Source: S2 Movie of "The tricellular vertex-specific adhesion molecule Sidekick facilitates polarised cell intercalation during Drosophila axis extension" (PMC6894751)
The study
The authors ask what Sdk, a protein found at the level of adherens junctions where three cells meet, does in a tissue that is being remodelled. They film live Drosophila embryos during germband extension, track the cells, and compare sdk null mutants with wild type.

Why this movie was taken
It is the example of a tracked sdk mutant movie (embryo 3); S1 Movie is the wild-type counterpart. Genotype sdk[MB5054]; ubi-DE-Cad-GFP. Grey: E-cadherin-GFP, marking apical cell outlines. Magenta dots: centroids of tracked neurectoderm cells selected for analysis; other cell types were excluded. Single panel, ventral view, spinning disc confocal, 40x, 21 °C; the image is an apical surface at adherens junction level that follows the embryo's curvature. One frame every 30 s; the printed clock runs from 0 to 30 (taken as minutes). Time 0 is when the tissue strain rate along the anteroposterior axis exceeds 0.01 per minute. Axis ticks are unlabelled, probably µm; anterior is not marked.

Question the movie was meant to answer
In an embryo lacking Sdk, how do the shapes and arrangement of the ventral ectoderm cells change over the first 30 min of germband extension?

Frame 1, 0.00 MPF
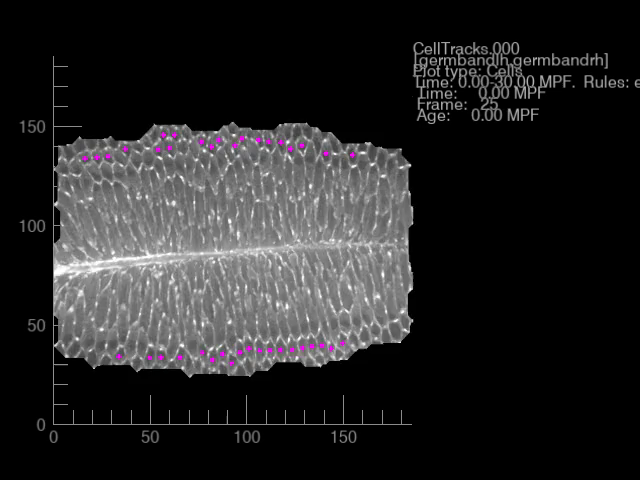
The tissue is the ventral epithelium of an embryo lacking Sdk, a single sheet whose cells are bound at their apical edges by E-cadherin junctions, outlined here by the GFP fusion. In wild-type embryos, the germband lengthens along the head–tail axis and narrows toward the midline. Planar-polarised myosin II shrinks junctions between anterior and posterior neighbours, and new contacts then grow along the body axis, so cells intercalate. Pull from the invaginating posterior midgut also stretches cells along that axis. Because each exchange passes through points where three or more cells meet, the experiment asks whether losing Sdk from those vertices alters cell shape change and rearrangement.

At time zero the embryo is still in the aftermath, or last stage, of mesoderm invagination. The ventral furrow has drawn to a narrow, E-cadherin-rich seam along the midline, and on both flanks cells are strongly elongated toward it, as expected if the infolding mesoderm pulls on them. Some of these are probably lateral mesoderm or mesectoderm cells yet to move in, since the selected neurectoderm cells lie only along the lateral margins, where cells are more compact and polygonal. So the sheet is coherent without Sdk and can transmit this pull; whether it remodels normally cannot yet be judged.

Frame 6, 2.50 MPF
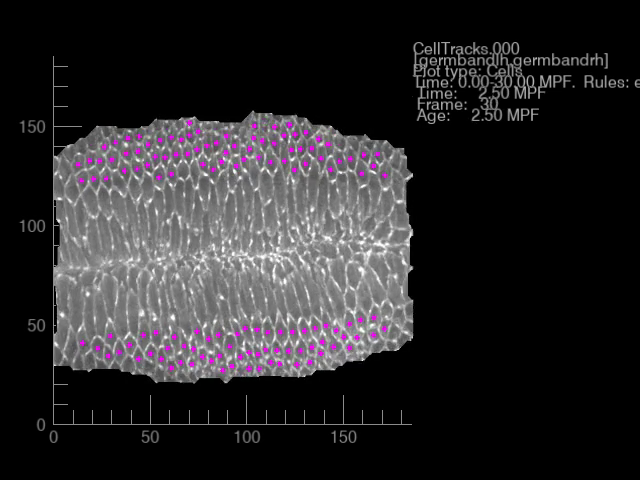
The ventral furrow is closing and the ectoderm is flowing in behind it. Tracked rows on both flanks move about 10 axis units (probably µm) toward the midline in 2.5 min, starting near 4–5 units per minute and slowing by about half on one flank, and more neurectoderm cells come into view around the embryo's sides. The mesoderm is probably finishing its internalisation and drawing the sheet ventrally.

The continuous seam breaks up into a band of tiny cell outlines and puncta, starting toward one end of the embryo and spreading along the midline. These are probably the small apices of the last mesoderm cells still to go in, mixed with folded membrane, so the seam's earlier brightness may have come partly from stacked membranes rather than E-cadherin enrichment. The flanking cells, which are then the better mesectoderm candidates, remain stretched toward the midline, but many look broader.

Tracked cells move as coherent rows, with spacing along the body axis growing only about 3–6%. Ventral flow thus dominates over visible intercalation, and the sheet can close its midline without Sdk.

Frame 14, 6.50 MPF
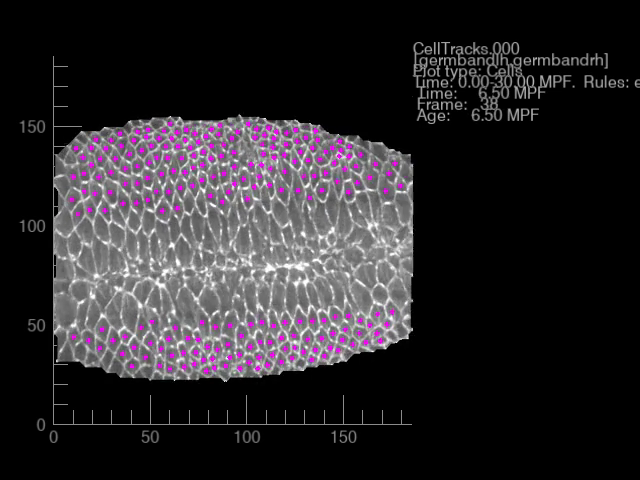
The ventral ectoderm is now lengthening, with much of the early change visible as cell shape change. The stretched cells beside the midline shorten toward it and broaden along the body axis, becoming rounder, most clearly toward both ends, while mid-trunk cells remain columnar. This probably reflects relaxation as mesoderm pull fades, with posterior midgut pull possibly adding axial stretch; neither force is visible here.

The tracked neurectoderm lengthens along the axis by roughly 10–14% in 4 min, and widening of its own cells accounts for about two-thirds of that. Both innermost tracked rows gain about 10 units on the midline, but the midline itself drifts toward one flank, so one side appears to advance much faster. That asymmetry is probably embryo roll, which also brings more neurectoderm into view on the faster side. On that side, a small patch of lateral apices is blurred, probably where the surface dips.

The midline puncta narrow again into a bright line in mid-trunk. The innermost tracked rows largely keep their order, so loss of Sdk has not prevented this early shape change; intercalation remains hard to judge.

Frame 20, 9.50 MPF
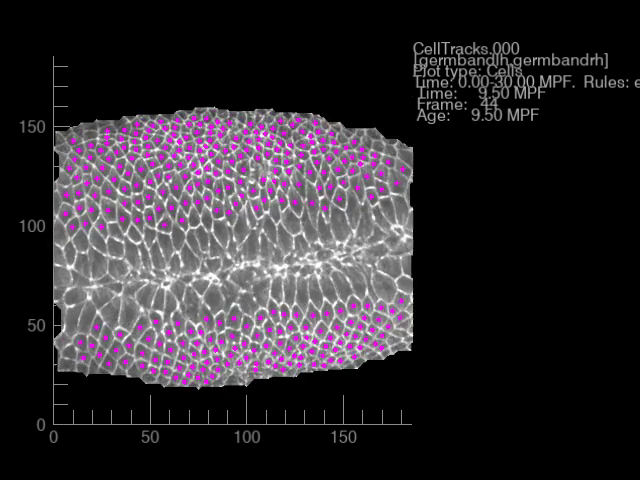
Axial extension now runs at about 3.5% per minute on both flanks while ventral flow slows, so the tissue is passing from furrow closure into convergent extension. The neurectoderm lengthens along the body axis by about 10–11% in 3 min, faster than before on one flank and as fast as before on the other. Cells toward one end travel 7–12 units outward while those at the other barely move or drift slightly the opposite way; the faster end is probably posterior, where midgut invagination would pull.

Meanwhile the innermost tracked rows close the gap between them by roughly 15%, as the ventral cells between them shorten toward the midline and broaden. Within the neurectoderm, widening of the cells explains only about half of the extension, so rearrangement is probably already contributing. Mid-trunk cells lag, staying columnar and fanned against the seam, perhaps still held by internalised tissue.

The mid-trunk bright line loosens into puncta and tilts, probably as the embryo twists. Without Sdk the sheet extends as a continuous epithelium; individual lateral neighbour exchanges cannot yet be followed, and the blurred lateral patch is still out of focus.

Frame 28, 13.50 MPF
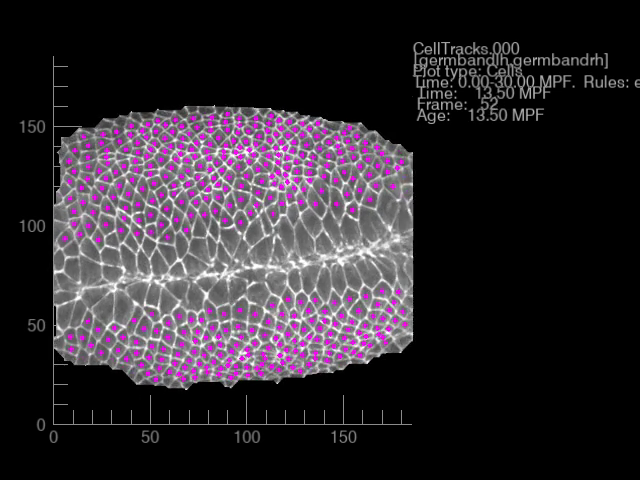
The germband is in sustained rapid axial extension, about 3.6% per minute on both flanks, and the ventral midline is beginning to seal. On one flank, two recognisable cells in the innermost tracked row separate from about 49 to 58 units (nearly 20% in 4 min), while cells toward the opposite end barely shift. Strain is therefore graded, strongest toward the presumed posterior, as midgut pull would predict (PMC4636290).

The tracked rows still converge, and the lagging mid-trunk cells shorten and broaden against the midline, suggesting that mesodermal tension is easing there too. The punctate band collapses toward a thin line at the presumed anterior and in mid-trunk, but stays a band of puncta posteriorly; its tiny apices are nearly gone, as expected if they belonged to internalising mesoderm. Mainly one or two rows of large cells, probably mesectoderm, now flank it.

The innermost row keeps its order. Across the neurectoderm, however, cell widening explains only about 40% of the extension, so rearrangement probably supplies the rest, although individual exchanges cannot be resolved. The lateral patch that was blurred comes into focus as small, crowded apices. Without Sdk, strong early extension and midline closure still proceed.

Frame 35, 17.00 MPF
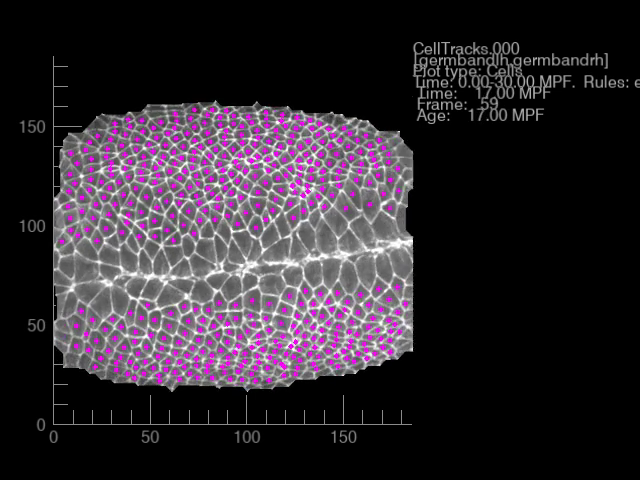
Axial extension continues at nearly the same pace, about 3.6% per minute across the neurectoderm. The same stretch of the innermost tracked row, toward the presumed posterior, lengthens from about 58 to 69 units in 3.5 min (nearly 20%). Its cells keep their order, but a few outer cells reach the row's ventral edge, so its lengthening need not come from shape change alone. Across the neurectoderm, cell widening accounts for a little over half of the extension, and the average cell becomes slightly longer along the axis than across it. Cells toward the presumed posterior travel about 20 units while those at mid-trunk travel about 8, so the gradient persists, consistent with posterior midgut pull.

The tracked rows converge by roughly 10–17% as the lagging columnar cells shorten and broaden, probably as the last mesodermal tension relaxes. The midline toward the presumed posterior tightens from a punctate band into a line.

The cluster of tiny, crowded apices persists laterally. It could be a slowly resolving multicellular vertex or cells constricting; similar crowding appears laterally in the wild-type movie at this stage, so it cannot be attributed to loss of Sdk.

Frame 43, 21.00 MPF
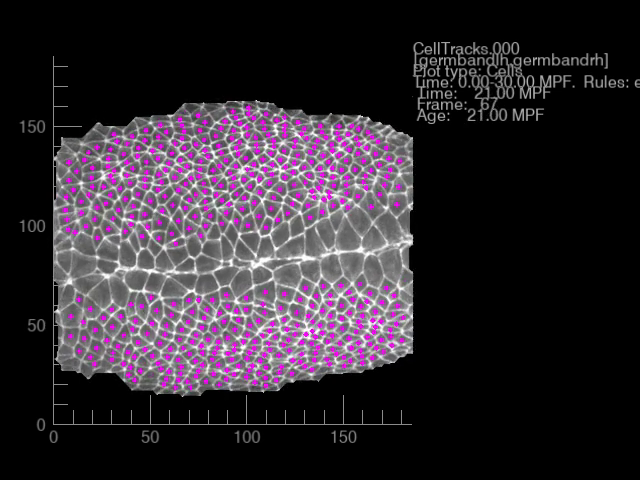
Axial extension is decelerating, from about 3.6 to 2.7% per minute on both flanks. Along one innermost tracked row, a mid-trunk cell moves about 1 unit while a cell toward the presumed posterior moves about 14 in 4 min, against about 20 in the previous 3.5 min. The span between them grows by roughly 13%. The gradient still fits posterior pull, now perhaps weakening; in wild-type embryos axial cell elongation also ends at about 20 min (PMC11081494). Cell widening now supplies less than half of the extension, and rearrangement probably the rest.

The two innermost tracked rows close by another 10–15%, and the last columnar cells toward the posterior become broad polygons, consistent with residual mesodermal tension being nearly gone. The midline there tightens into a mostly single line with a few bright knots, probably junctions meeting as the mesectoderm rows seal.

The lateral cluster of tiny apices travels posteriorly with its neighbours and spreads somewhat along the axis, weakly favouring slow multicellular rearrangement over progressive constriction. The wild-type movie shows comparable crowded, axially aligned lateral junctions, so this persistence is not by itself evidence of delayed vertex resolution without Sdk.

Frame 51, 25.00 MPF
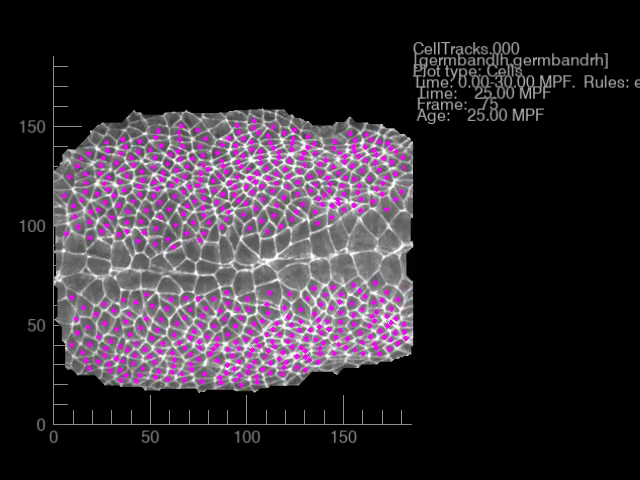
Axial extension is slowing further, to about 2.1% per minute, with the neurectoderm narrowing as well as lengthening. On one flank, an innermost tracked cell toward the presumed posterior moves about 8 units in 4 min, against about 14 in the last interval, while a mid-trunk cell barely shifts and cells at the opposite end drift about 3–5 units the other way. Waning midgut pull would explain this, though the force itself is not visible.

On the other flank, an outer tracked cell advances about 7 units toward the midline and the innermost row beneath it only about 2, so the neurectoderm between them narrows by about 9%; the first flank narrows by about 6%. The average cell's own axial length barely changes, so most of the extension now probably comes from intercalation, although no single exchange is resolved and residual roll could affect the flanks differently.

The ventral strip narrows more modestly, and the midline's bright knots fade into thinner junctions, as they do in the wild-type movie, probably as mesectoderm contacts relax. The lateral cluster of tiny apices spreads along the axis but persists.

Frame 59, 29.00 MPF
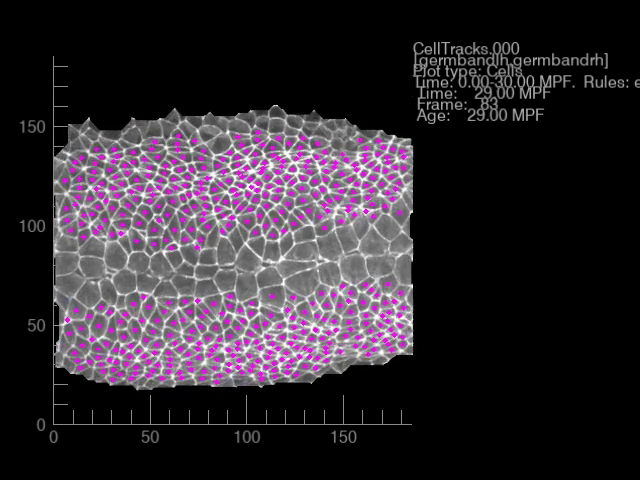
Axial extension continues to slow, to about 1.7% per minute, while the neurectoderm still narrows toward the midline. Innermost tracked cells toward the presumed posterior move only about 5–7 units in 4 min and mid-trunk cells barely shift. The ventral strip between the innermost rows keeps its width at mid-trunk, so its shape change seems largely complete.

On one flank, outermost tracked cells advance about 6 units and the innermost row about 2, so the neurectoderm narrows by roughly 8%; the other flank narrows by about 5%. Cell widening explains only about a third of the extension, so intercalation probably supplies most of it. Bright points where several junctions converge persist laterally, resembling rosettes, though no exchange is resolved. The lateral cluster of tiny apices also remains, slightly more spread along the axis.

Behind that narrowing band, larger unselected cells, probably dorsal ectoderm, enter view. Some look rounded, perhaps nearing mitosis. At the midline, the remaining bright mid-trunk junctions thin further, probably as mesectoderm contacts relax. The sheet has extended coherently without Sdk.

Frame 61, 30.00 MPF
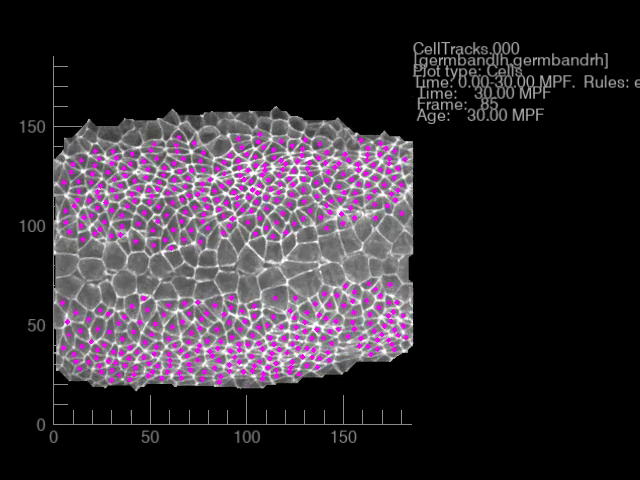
The germband is still extending slowly, with no visible change in its mode of remodelling. Innermost tracked cells toward the presumed posterior move about 1–2 units in this minute while those at mid-trunk barely shift. The neurectoderm as a whole lengthens by about 1.3–1.6% in this minute, similar to or slightly below the preceding interval and less than half its earlier rate of about 3.6% per minute. The graded pattern still fits residual posterior pull, with intercalation probably contributing laterally.

The midline cells and innermost rows keep their arrangement, and further neurectoderm narrowing is too small to call. The cluster of tiny apices remains a bright knot with axially stretched junctions. Some tracked centroids jump there, so exchanges cannot be inferred from the tracks.

Over 30 min, the Sdk-null epithelium has stayed continuous, relaxed its furrow-stretched cells and extended substantially. Its neurectoderm cells end about 10% longer along the axis than across it, whereas those of the wild-type embryo are slightly shorter along the axis. That is compatible with somewhat weaker rearrangement offset by more cell elongation, but one embryo of each genotype cannot establish a defect.

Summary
In this Sdk-null embryo, a continuous E-cadherin-linked epithelium passes from ventral furrow closure into germband extension. At 0 min, ventral cells are strongly stretched toward a bright midline seam, probably by the invaginating mesoderm. Until about 6.5 min ventral flow dominates, though extension is already under way; the stretched cells then shorten toward the midline and broaden along the body axis as that pull fades, mid-trunk and presumed posterior cells last. The neurectoderm lengthens at about 3.5% per minute from 6.5 to 17 min, up to about 5% toward the presumed posterior, as posterior midgut pull would predict. The strip between the innermost tracked rows narrows from about 100 units to 60 by 6.5 min and roughly halves again by 30 min, as the last tiny midline apices, probably mesoderm, disappear and the midline tightens into a simple contact between large, probable mesectoderm cells. From 17 min extension slows, to about 2.7, then 2, then 1.5% per minute. Cell widening supplies about two-thirds of early extension, 40–55% from 6.5 to 21 min, and little after that, so rearrangement probably supplies the rest.

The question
The movie answers this partly. Shape change is clear: ventral cells pass from stretched columns (0 min) to broader cells (6.5 and 17 min), then large polygons (25 and 30 min), while neurectoderm cells go from about 0.7 to 1.1 times as long along the axis as across it. Arrangement is inferred: the tissue lengthens more than its cells do, so cells must rearrange, but I resolved no clean individual exchange and some tracked centroids jump. Innermost rows keep their order, yet outer cells join their edge. The sheet can close and extend without Sdk. In the wild-type movie the neurectoderm extends at similar rates, but from 13.5 to 21 min cell elongation contributes less (about 0.4 against 1.1% per minute) and rearrangement slightly more (2.2 against 1.7), and cells end at a ratio of 0.95. This fits a role for Sdk in junction rearrangement (PMC7479261), but the rearrangement difference is small, and one embryo of each genotype cannot establish it.

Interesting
First, the mutant neurectoderm keeps its overall extension while its cells end more elongated along the axis. Weaker intercalation may let midgut pull stretch cells more. Confidence is low to moderate, since embryo roll and curved flanks affect the measurement. Compare shape and rearrangement rates in several embryos of each genotype, with Sdk restored, and with midgut pull reduced.

Second, a lateral cluster of tiny apices emerges by 13.5 min from a patch that was blurred at 4–10 min, travels posteriorly and becomes axially stretched, persisting to 30 min. It could be a former dip in the surface, constricting cells, or a slowly resolving multicellular vertex. Wild type shows similar crowded lateral knots, so confidence in a Sdk effect is low. Measure vertex lifetimes in both genotypes, with myosin II imaged.

Third, the probable mesectoderm cells become about 2.5 times larger apically than neighbouring neurectoderm while bright midline E-cadherin thins. The wild-type movie shows the same, so this is probably normal midline behaviour rather than an effect of losing Sdk. They may be relaxing after furrow tension or preparing to divide. A sim reporter and a cell-cycle marker would help separate these.

